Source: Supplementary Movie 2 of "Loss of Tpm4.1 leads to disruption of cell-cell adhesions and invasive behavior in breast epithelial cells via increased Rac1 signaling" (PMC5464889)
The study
The authors use siRNA to deplete tropomyosins made from the human TPM4 gene (high molecular weight Tpm4.1 or low molecular weight Tpm4.2; tropomyosins bind actin filaments) in cultured breast epithelial cells, and study cell adhesion, movement and the actin cytoskeleton.

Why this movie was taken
It is one of three matching movies of untransformed human MCF10A cells, treated with scrambled, Tpm4.1 or Tpm4.2 siRNA; this one is taken to be Tpm4.1 siRNA. Cells were replated on laminin-coated glass. Single panel, differential interference contrast (DIC), no fluorescent marker; grey shading shows relief, not a protein. One image every 5 min; the printed clock runs from 0 to about 5 h 25 min (66 frames). A white scale bar is drawn; its length is not stated for the movie (20 µm in the related figure stills).

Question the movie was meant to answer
How do the treated cells, including any that divide, behave towards neighbouring cells over time?

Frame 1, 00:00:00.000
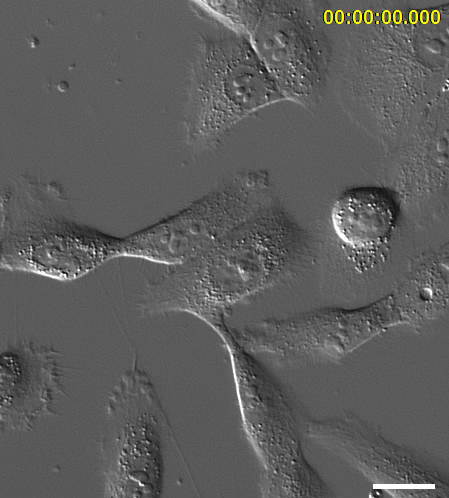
These are MCF10A breast epithelial cells, which grip laminin through integrins, crawl by pushing out actin-rich lamellae, and join neighbours through cadherin junctions anchored to actin. Tropomyosins coat actin filaments and help set which ones myosin II can pull on. Tpm4.1, the isoform probably depleted here, could therefore affect both how firmly cells grip each other and how they move; the movie tests whether contacts hold as cells migrate and divide.

At the start the culture is sparse, and most cells are well spread, with flat, granule-filled cytoplasm and nucleoli visible in several nuclei. Some cells touch: a pair at the top shares a distinct border, while the central cells form a loose chain, two of them joined only by a narrow neck. Smooth, inward-curving edges on this chain suggest actomyosin cables under tension between adhesion sites, so contractility is probably not abolished. Broad, thin margins and fine spikes on other cells mark protrusion or partial retraction, which a single frame cannot separate.

One tall, rounded cell beside the chain may be entering mitosis, but its granule-packed tail and the lack of visible chromosomes leave poor attachment or contraction possible. Contact stability cannot be judged yet.

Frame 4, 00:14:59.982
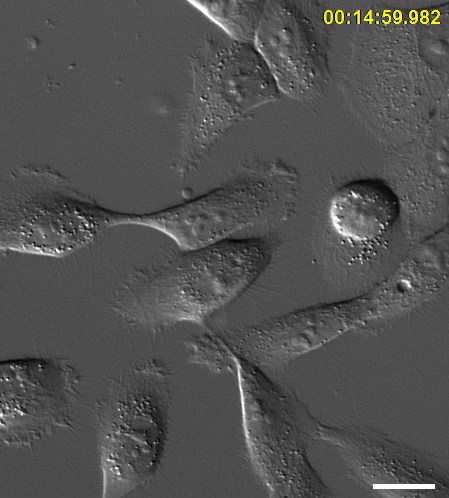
The central cells are pulling apart by crawling in different directions, but their contacts stretch rather than break. The middle cell has reversed polarity: it withdraws the broad margin facing the rounded cell, leaving fine retraction fibres, and spreads a spiky lamella on the opposite side. That probably takes Rac/Arp2/3-driven protrusion at the new front and myosin II contraction at the new rear, so both seem to work here. Its link to the elongated cell below thins to a narrow strand, while that cell ruffles out a small lamella of its own beside it.

The pair above moves apart more steadily. Both extend outer margins, and the neck between them lengthens under a deepening, smooth arc, as expected of a tensed bridge whose junction holds. Whether this stretchiness reflects Tpm4.1 loss needs the scrambled control.

The pair at the top keeps its shared border. The rounded cell stays round for the full 15 min, its granule-filled skirt still attached, so mitosis remains unproven.

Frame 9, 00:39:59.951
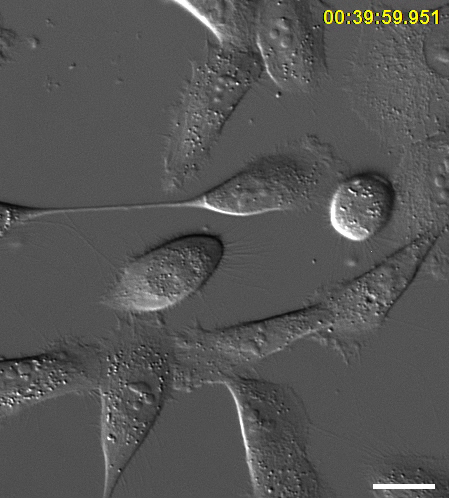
The cells are trading contacts: some junctions let go while new ones form. The middle cell's strand to its lower neighbour is gone by about 25 min; it then pulls away from the upper cell too, contracting into a thick oval fringed by retraction fibres. Its earlier spiky front has also shrunk, so the polarity reversal did not last; this may be rounding before mitosis or simple detachment.

The small lamella I assigned to the lower elongated cell more likely belongs to the slanted cell, which advances it to meet two cells at lower left, so contact formation still works.

The separating pair stays joined by a long, straight tether, suggesting tension; junction, tail and old cytokinetic bridge remain indistinguishable. At the top, one cell narrows and the shared border peels open from its free end.

The rounded cell draws in its skirt and last tail, becoming compact and unblebbed. That strengthens the case for mitosis, though chromosomes remain unseen.

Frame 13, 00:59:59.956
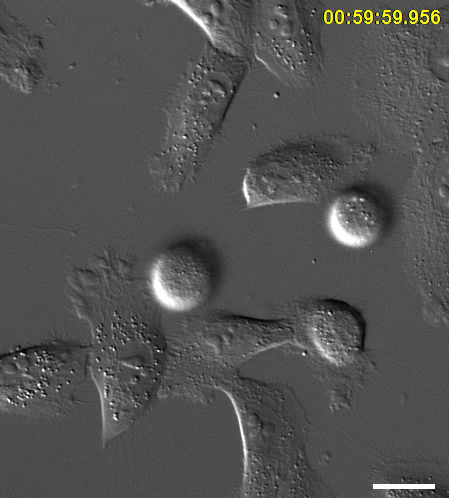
The cells are now giving way under their own tension, while the middle cell rounds up. Its oval body becomes a smooth sphere within about 10 min and stays unblebbed, fitting mitotic rounding, in which RhoA-driven cortical tension and hydrostatic pressure lift the cell as adhesions loosen. The first rounded cell is more spherical too. Neither has cleaved, and I cannot identify chromosomes with confidence.

The long tether holds until 50 min and is gone by 55; the cell's pointed rear then shortens into a blunt, concave edge, so the strand was probably under load. Its failure point is unseen, so a broken junction or a released tail both remain possible.

Between 55 and 60 min, the right-hand chain cell loses its anchorage beside the large flat cell and recoils into a hump, yet its narrow junction with its chain neighbour survives. The lower-left cell likewise retracts its long tail, having advanced a broad ruffled lamella into space the middle cell vacated. Contractility and protrusion thus persist; whether adhesion is abnormally weak needs the control.

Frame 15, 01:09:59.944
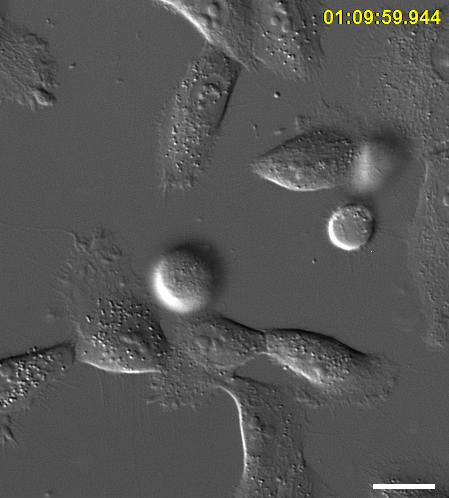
The first rounded cell divides, which settles its identity: its rounding was mitotic, not poor attachment. By 65 min it has elongated and pinched at its waist, the expected work of a RhoA-driven actomyosin ring; by 70 min two bodies stand apart. The visible daughter is a smaller sphere ringed by fine fibres, with faint lines inside that may be separated chromatin. Its sister is blurred, so it sits higher, beside or partly over the neighbouring cell, suggesting a tilted division axis and weak hold on the laminin. No bridge is visible, though a thin midbody link could be missed. If Tpm4.1 is depleted, furrowing did not need its full amount.

The recoiled chain cell re-spreads within 10 min, advancing a lamella away from its neighbour while their junction holds as a sharp border, so that contact bears load. At the top, the narrowed cell does not rejoin its old right-hand partner: it now hangs from a third cell above, which spreads a thin, spiky lamella into the corner between them. The middle cell stays spherical, uncleaved.

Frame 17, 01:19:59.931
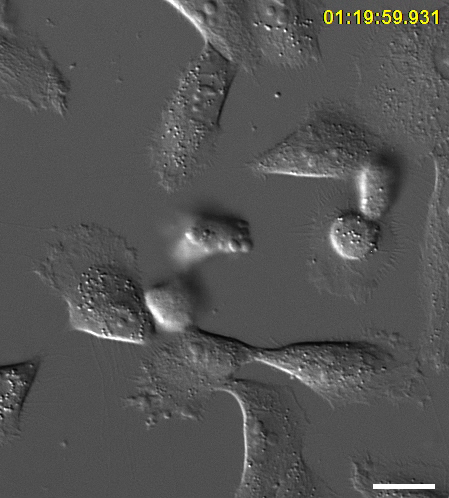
The middle cell divides, confirming that its rounding was mitotic. Its waist is pinched by 75 min, and by 80 min two daughters stand apart, so ring constriction again takes roughly 5-10 min. The lower daughter settles between two spread neighbours; the upper one lies in open space, elongated and blebbing at its far end. Blebs form where pressure pushes membrane off a weakened cortex, and they commonly vent tension at the poles of dividing cells, so this need not be a Tpm4.1 defect. No bridge is visible, though blur could hide one.

The first division's daughters now touch as the raised sister comes into focus, which weakens my suggestion of poor hold. The other daughter spreads a thin, fibre-fringed lamella around its still-round body, presumably by renewed integrin adhesion and Arp2/3-driven actin growth.

Elsewhere, the far-left cell's tip parts from the lower-left cell by 75 min and withdraws, while the chain junction stretches into a narrow neck but holds. Contacts therefore fail selectively.

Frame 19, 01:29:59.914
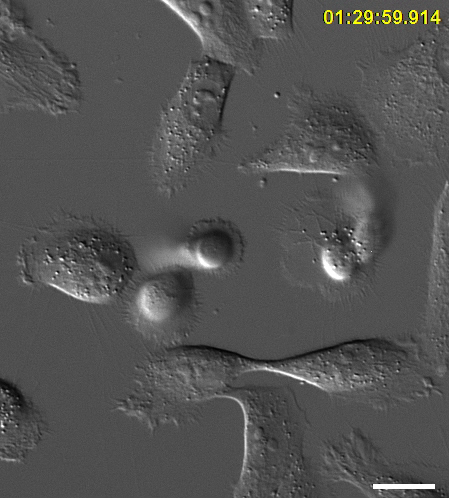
The newborn daughters are switching from mitotic rounding to re-adhesion, probably as falling Cdk1 activity lets integrin adhesions and Arp2/3-driven lamellae rebuild. The middle cell's upper daughter loses nearly all its blebs by 85 min, so its cortex recovers quickly, and by 90 min both daughters have spiky skirts gripping the laminin around still-tall bodies. A blurred lobe runs back from the upper daughter above the focal plane; it may be a raised part of the cell or hide a midbody link.

The first division's attached daughter flattens further, with granules spreading beyond its shrinking dome. Its sister blurs again into a tall column beside it, so I was too quick to discount poor hold.

Neighbours make room: the chain cell parts from the lower daughter, and the lower-left cell withdraws its broad lamella, becomes a thick oval and backs away, leaving retraction fibres. That could be migration or early rounding. The chain junction still holds.

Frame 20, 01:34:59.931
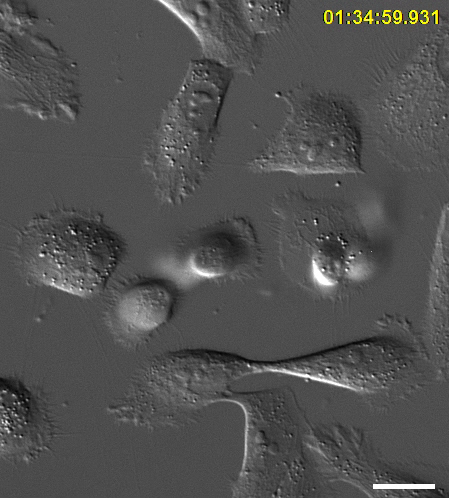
The newborn daughters spread and move apart together, so renewed laminin adhesion is probably supplying the pull that separates them. The middle cell's upper daughter widens its spiky skirt into a lopsided lamella pointing away from its sister, an early sign of front-rear polarity, while the lower daughter shifts the opposite way. The blurred lobe now lies between them, making a raised cytokinetic bridge more plausible, though a lobe of either cell would look similar. The first division's attached daughter extends its lamella further; its sister's column is now two blurred patches, still poorly attached or lying over it.

The lower-left cell keeps a spiky margin and shows more granules in focus, so early mitotic rounding looks less likely than migration.

Elsewhere, the large flat cell withdraws, leaving retraction fibres, as a gap opens beside its neighbour. The lower-right cell advances to apparent contact with the cell below the chain, whose own junction lengthens but holds.

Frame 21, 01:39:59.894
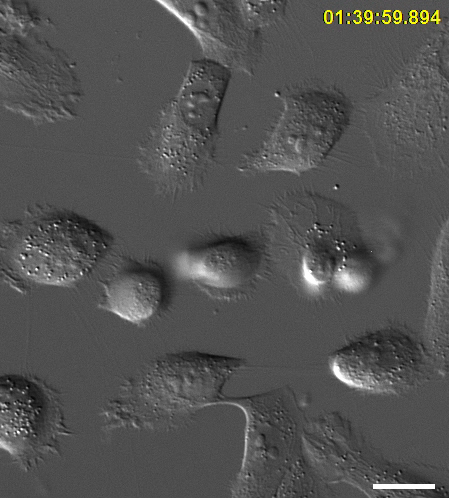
The chain junction that had borne load for over an hour finally lets go. The right-hand chain cell recoils by more than the scale bar's length within 5 min, collapsing from a stretched wedge into a thick, granule-packed oval braced against the cell at its far side. Such a fast, one-sided shortening fits release of stored actomyosin tension, so contractility remains strong. Its partner barely recoils: it keeps a pointed tip where the neck was, with faint strands, retraction fibres or membrane tethers, crossing the gap. Rupture at the junction is therefore likely, but a torn tail is possible. The partner still holds the cell below, so only the most stretched contact failed.

The middle cell's daughters have a clear gap between them. The raised lobe stays with the upper daughter, making my cytokinetic bridge suggestion less likely. That daughter spreads its skirt further, while its sister pulls in much of hers, so re-adhesion is uneven. The first division's attached daughter widens its lamella until it nearly meets the upper daughter's spikes.

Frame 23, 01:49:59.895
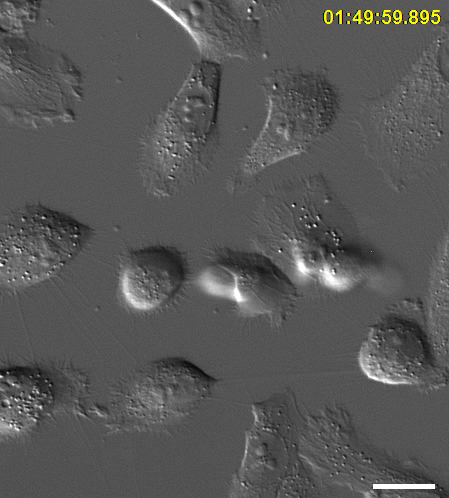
The chain partner loses its second anchor, so its contact with the cell below held only briefly after the first rupture. The neck narrows by 1:45 and is gone by 1:50. Both edges draw back, and the partner shortens into an oval, leaving a faint strand between them. My reading that only the most stretched contact fails needs softening: losing one anchor may have shifted load to the next.

The long strand to the recoiled cell shifts with the partner's tip, so it is probably a suspended membrane tether rather than a fibre stuck to laminin. At its opposite end, the partner nearly meets a neighbour advancing a spiky lamella. The recoiled cell ruffles on one side, restarting protrusion.

The middle cell's daughters diverge in re-adhesion. The upper one flattens, still carrying its raised lobe behind a sharp fold, and its margin reaches the first division's spreading daughter. The lower stays domed within a ring of spikes as its neighbour withdraws, trailing long retraction fibres.

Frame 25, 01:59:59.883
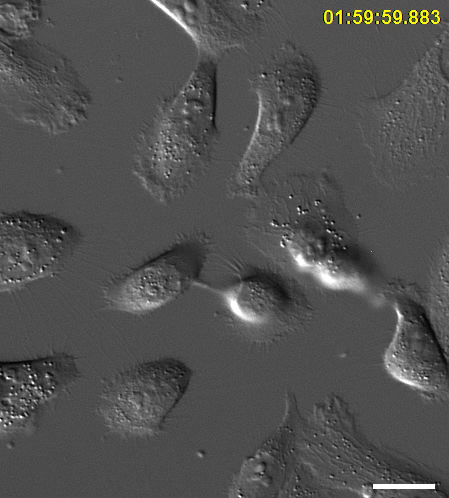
The middle cell's daughters move apart but appear to remain linked. The lower one finally flattens within 10 min, stretching from a dome into a spiky-edged oval pointing away from its sister. As it pulls away, the raised lobe shrinks toward the upper daughter and a thin, taut strand comes into focus between them. I was too quick to discount a cytokinetic bridge: this is probably one, still awaiting ESCRT-driven abscission, though a stretched tether would look similar. The upper daughter spreads its skirt but rounds up centrally, so flattening is not steady.

The chain partner's long tether fades to a short stub with a straight, barely visible thread beyond it by 1:55, and the stub is gone by 2:00. Faint lines still cross the gap, so either a thinned tether or retraction fibres on the laminin remain, but nothing there now carries an obvious load. The partner ends up isolated, because its left-hand neighbour withdraws its spiky lamella instead of building a junction.

The recoiled cell instead elongates and ruffles toward the first division's raised sister, whose blurred lobe stretches to meet it. They appear to touch, but their different heights leave a true junction unproven.

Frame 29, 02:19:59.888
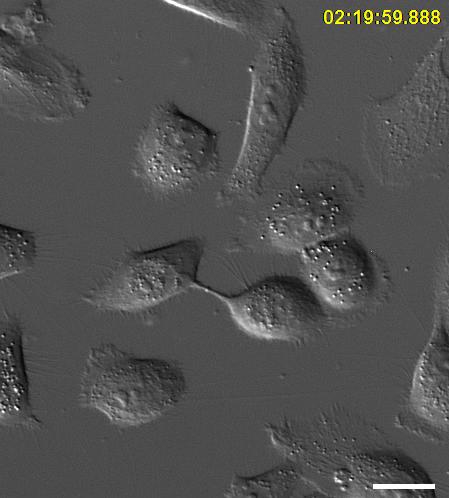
The last raised daughter finally grips the laminin, about 65 min after the first division. Its overhanging lobe loses touch with the recoiled cell by 2:05, so that meeting was probably not a firm junction. The lobe shortens, and by 2:15 the daughter is a compact dome with a thin lamella. By 2:20 it has flattened, with granules spread through it and a sharp border against its sister, suggesting cadherin contact. Its weak hold was therefore delayed adhesion, not lasting failure.

The middle cell's upper daughter also flattens, absorbing its lobe into a teardrop whose leading side reaches this new pair. The strand to its sister stays taut an hour after furrowing, strengthening the case for an uncut bridge.

Elsewhere, tension still wins. Between 2:05 and 2:10 the neck joining two upper cells fails: the lower cell recoils into a dome, while the upper edge straightens. The elongated neighbour then stretches up to apparent contact with that edge. At left, two cells withdraw, leaving the chain partner isolated.

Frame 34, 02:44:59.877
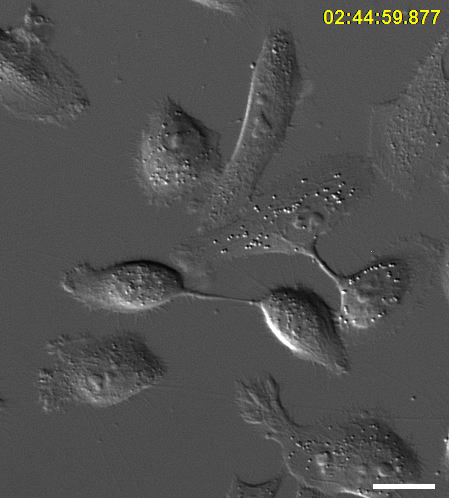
Sister cells now crawl apart while staying tethered. The first division's daughters part along most of their shared border by 2:25, and the remaining neck, which carries a small bulge at first, is drawn into a taut cord by 2:45. The broad border I called a likely cadherin contact was therefore short-lived; the cord may be a concentrated junction or an uncut cytokinetic bridge about 95 min after furrowing. Both daughters are flat, with visible nuclei. One spreads broadly behind a tense, inward-curving edge, and the other extends a thin, granule-free lamella away from it.

The middle cell's daughters roughly double the length of their thin strand without breaking it, as one elongates and the other turns its spiky front away. This still favours a bridge.

Elsewhere, the elongated cell withdraws from the top cell, so that contact also failed, while its opposite end meets the spreading daughter. A lower cell builds a ridged, fan-shaped lamella, so protrusion remains vigorous.

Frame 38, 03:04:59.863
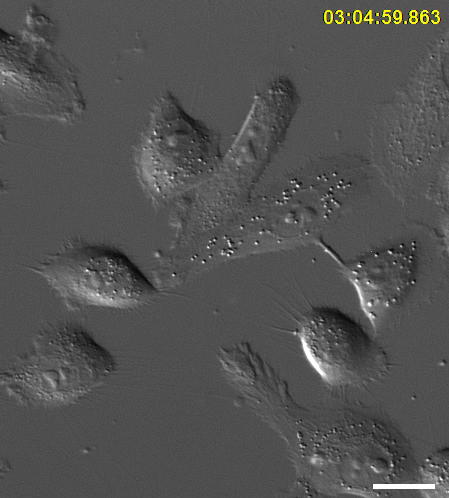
The link between the middle cell's daughters finally gives way. Their strand thins several-fold between 2:45 and 2:50, leaving its middle barely distinguishable from the bare substrate, and its continuity cannot be shown after that, about 90-100 min after furrowing. By 3:00 a short end with a small knob is left on the right-hand daughter, while a faint thread still trails from her sister. If it was a cytokinetic bridge, ESCRT-driven abscission or pulling could have parted it; DIC cannot tell which. The freed right-hand daughter rounds into a dome with retraction fibres behind, then spreads a spiky skirt on its far side. Its sister stays elongated, moving away.

The first division's daughters keep their cord nearly two hours after furrowing. One narrows into a triangle with a tense edge and tail, so the link still seems loaded.

New contacts also form. The elongated cell hauls in its rear by most of a scale bar's length while widening its front lamella against its left neighbour, where a distinct border appears by 3:00. Meanwhile the spreading daughter's tip reaches the middle cell's left daughter. Junction or lamellar overlap is unresolved, but cells still seek neighbours.

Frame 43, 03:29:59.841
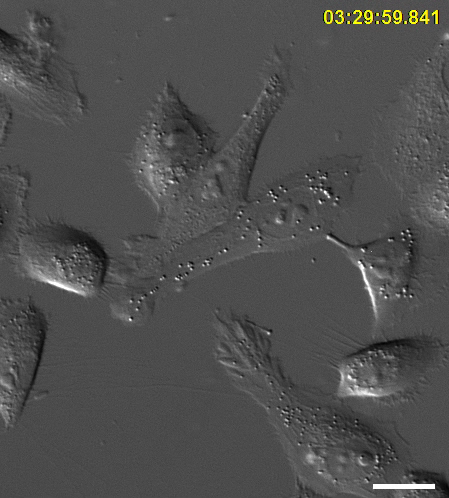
The middle cell's two daughters now migrate independently. The freed right-hand one turns from a dome into a polarised crawler within about 20 min: a lamella broadens on its far side while its rear narrows to a tense, concave edge trailing retraction fibres. Front protrusion and rear actomyosin contraction are therefore coupled again soon after the link parted. Its sister backs away from the spreading daughter and thickens, and by 3:30 only fine strands span the gap. Their meeting was thus brief, although the spreading daughter keeps advancing its tip after it, with granules lining up along the narrowing body. The retreat resembles contact inhibition of locomotion, but the sister was already moving that way.

Stable contacts coexist with this. The first division's daughters keep their short, thick cord about 140 min after furrowing, and the elongated cell stays against its left neighbour and the spreading daughter. Its rear thins into a tail, then sprouts a small lamella by 3:30, so it is probably pulling both ways. Selective contact loss continues; attributing it to Tpm4.1 still needs the control.

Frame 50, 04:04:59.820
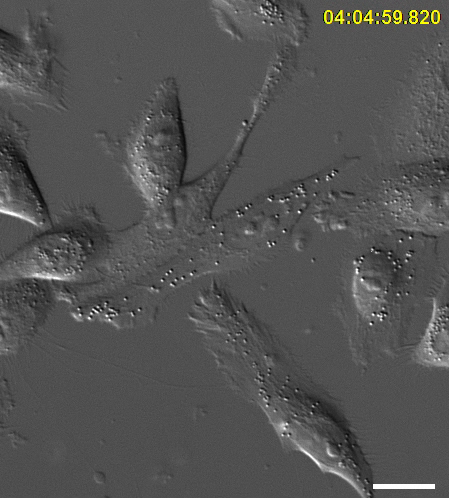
The first division's daughters finally separate. Their cord, which I listed among the stable contacts, detaches from the spreading daughter around 3:35-3:40, about 150 min after furrowing, and is absorbed into its triangular sister by 3:50. That sister's tense, concave edge relaxes and fans out a thin lamella toward the ground the middle cell's right-hand daughter has left. Losing the load probably freed the edge for Arp2/3-driven protrusion; whether a cytokinetic bridge or a junction parted remains open.

New contacts gather around the spreading daughter. The elongated cell pushes a broad lamella alongside it and spreads along the middle cell's left daughter, while the spreading daughter's own front advances nearly a scale bar's length and ruffles just below that meeting. So the left daughter's earlier retreat was not lasting avoidance. From the opposite side, a cell that has crept into the field beside the large flat cell, here called the incoming cell, pushes a lamella that meets the spreading daughter's rear by about 4:00. Lamellar overlap could mimic adhesion in each case. Meanwhile the elongated cell's tail thins to a strand just as the returning top cell meets its tip, so cells that lost contact can re-engage.

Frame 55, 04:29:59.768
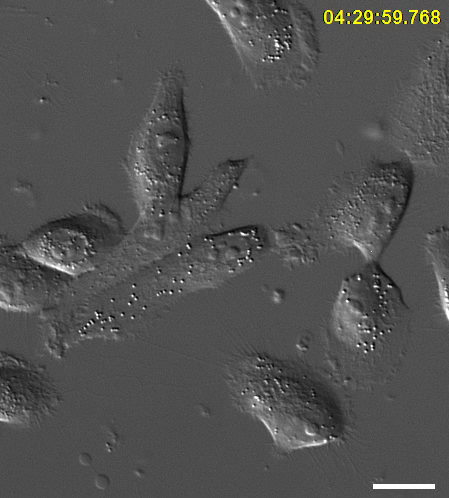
Tension is again concentrating cell contacts, while some rears release. The incoming cell withdraws its right side from the large flat cell behind it, contracting behind a smooth, curved edge that appears by 4:25. Its broad border with the triangular sister, intact until about 4:20, shrinks to a narrow neck by 4:30. Both cells taper into it, as expected of a loaded junction that still holds, probably pulled by actomyosin.

The elongated cell loses its meeting with the top cell by 4:10, so that re-engagement was brief. Its tail shortens over about 20 min, slower than the earlier recoils, suggesting progressive release and retraction. The spreading daughter similarly pulls in its tapered rear, going blunt between 4:15 and 4:25 and briefly leaving the incoming cell; the latter's ruffling lamella then follows and appears to touch again. Overlap remains possible.

The lower cell withdraws its fan-shaped lamella and its opposite tip, becoming a thick oval fringed by retraction fibres. Rounding before mitosis is possible, but a concave edge persists.

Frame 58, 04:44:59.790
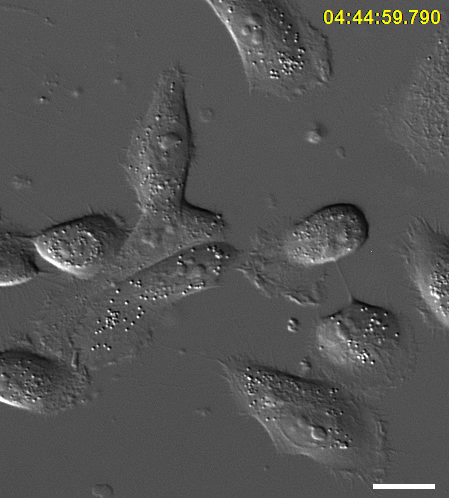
The incoming cell is tearing free of the triangular sister by hauling in its rear, but they keep a link. Their loaded neck thins stepwise into a straight, threadlike strand by 4:45, a junction remnant or pulled-out membrane tether rather than a holding border. The cell body contracts into a thick, smooth-edged oval and leaves the large flat cell fully behind, while its ruffling lamella sweeps round toward the gap below. Rear actomyosin contraction and Rac/Arp2/3-driven protrusion probably operate together here.

The elongated cell retracts its tail by about a scale bar's length, mostly within 10 min. A short, granule-filled lobe with a concave upper edge remains, and its granules run on from the left neighbour, so that neighbour is probably spreading over the retreating tail; the two stay in contact. The spreading daughter draws back until only a fine tip reaches the ruffling lamella, as its opposite front meets the lower-left cell. At far left, another broad contact narrows to a pointed neck.

The lower cell flattens again, spreading a wide lamella and showing an intact-looking nucleus, so I now discount mitotic rounding.

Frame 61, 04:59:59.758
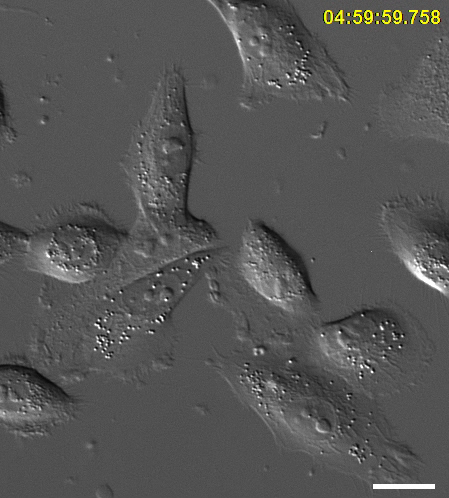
The incoming cell completes its escape from the triangular sister, then meets it again by a different route. Their thread is gone by 4:50, and the sister's drawn-out tip flattens into a straight edge, so the thread was probably under load; whether it broke or was reeled in is unseen. The freed body briefly rounds, then swings about a scale bar's length toward its ruffling lamella and elongates. Actomyosin contraction probably hauled the rear after an Arp2/3-driven front. By 5:00 that lamella fills the gap below and appears to touch both the sister and the lower cell, though overlap could mimic junctions.

Neighbours also polarise: the triangular sister widens its lamella on its free side, while the lower cell stretches a new front away from the group, carrying granules into it. The spreading daughter's rear sharpens to a point as its front broadens; the lower-left cell pulls back its facing margin, possibly through contact inhibition. At far left, the narrow neck holds.

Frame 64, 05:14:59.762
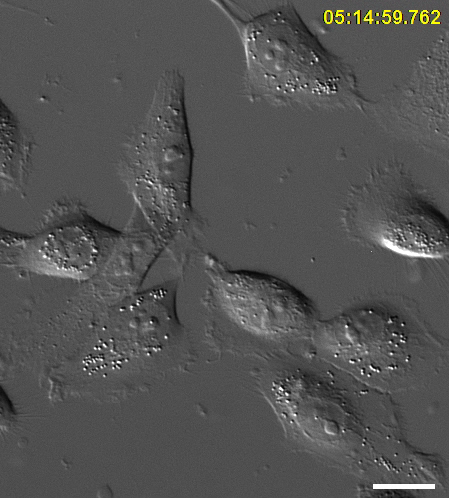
Three cells are now turning crawling contacts into what may be junctions. The incoming cell swings its thick body round toward its left-hand front and stays joined to the triangular sister at a waist that persists from 5:05. This supports real adhesion over mere overlap, at least there. The triangular sister's margin against the lower cell sharpens into a continuous ridge, although lamellar overlap could look the same. The lower cell withdraws its inner tip as its far end stretches away, so the group still pulls outward.

The spreading daughter releases its pointed rear stepwise over 10 min, leaving a blunt, concave edge, as expected when actomyosin shortens a tail once its adhesions loosen. By 5:15 a gap spanned by a thin veil opens where it bordered the elongated cell, whose margin also draws back into a dark, concave edge. Their contact is therefore shrinking too. The upright left neighbour, whose granule-filled lobe had lain over that margin, pulls the lobe in and tapers.

The top cell's front meets the upper-right cell, while the right-hand cell advances a spiky lamella ahead of a taut rear. The lower-left cell retreats.

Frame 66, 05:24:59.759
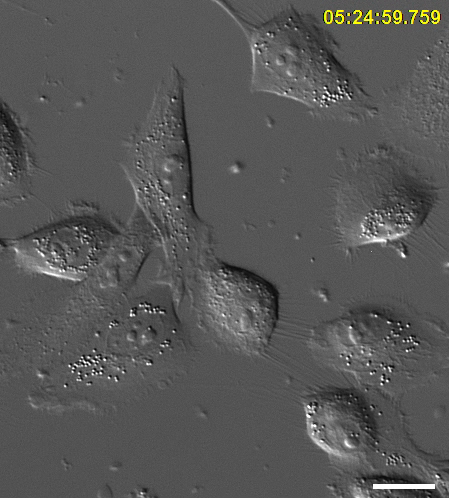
The incoming cell trades its old partner for a new one. Its left-hand front meets the upright left neighbour's lamella by 5:20, while its waist with the triangular sister narrows to a point. By 5:25 that contact is gone and the body has recoiled into a compact, sharp-backed cell, leaving many fine parallel strands across the gap. These are probably retraction fibres left on laminin, though some may be membrane tethers to the sister. The waist was adhesive enough to carry load, but it was not becoming the stable junction I suggested.

The lower cell rounds inward as its inner margin retracts along similar strands. The ridge it shared with the sister fades, which favours lamellar overlap there.

The upright left neighbour re-extends, pushing a granule-filled lobe down between the incoming cell and the spreading daughter. The elongated cell stays behind its concave edge beside it, still touching the left neighbour and the middle cell's left daughter. The right-hand cell hauls in its rear, trailing fibres, and advances.

The movie ends with protrusion, contraction and division all working, and most observed contacts transient. Whether Tpm4.1 loss shortens them still needs the scrambled control.

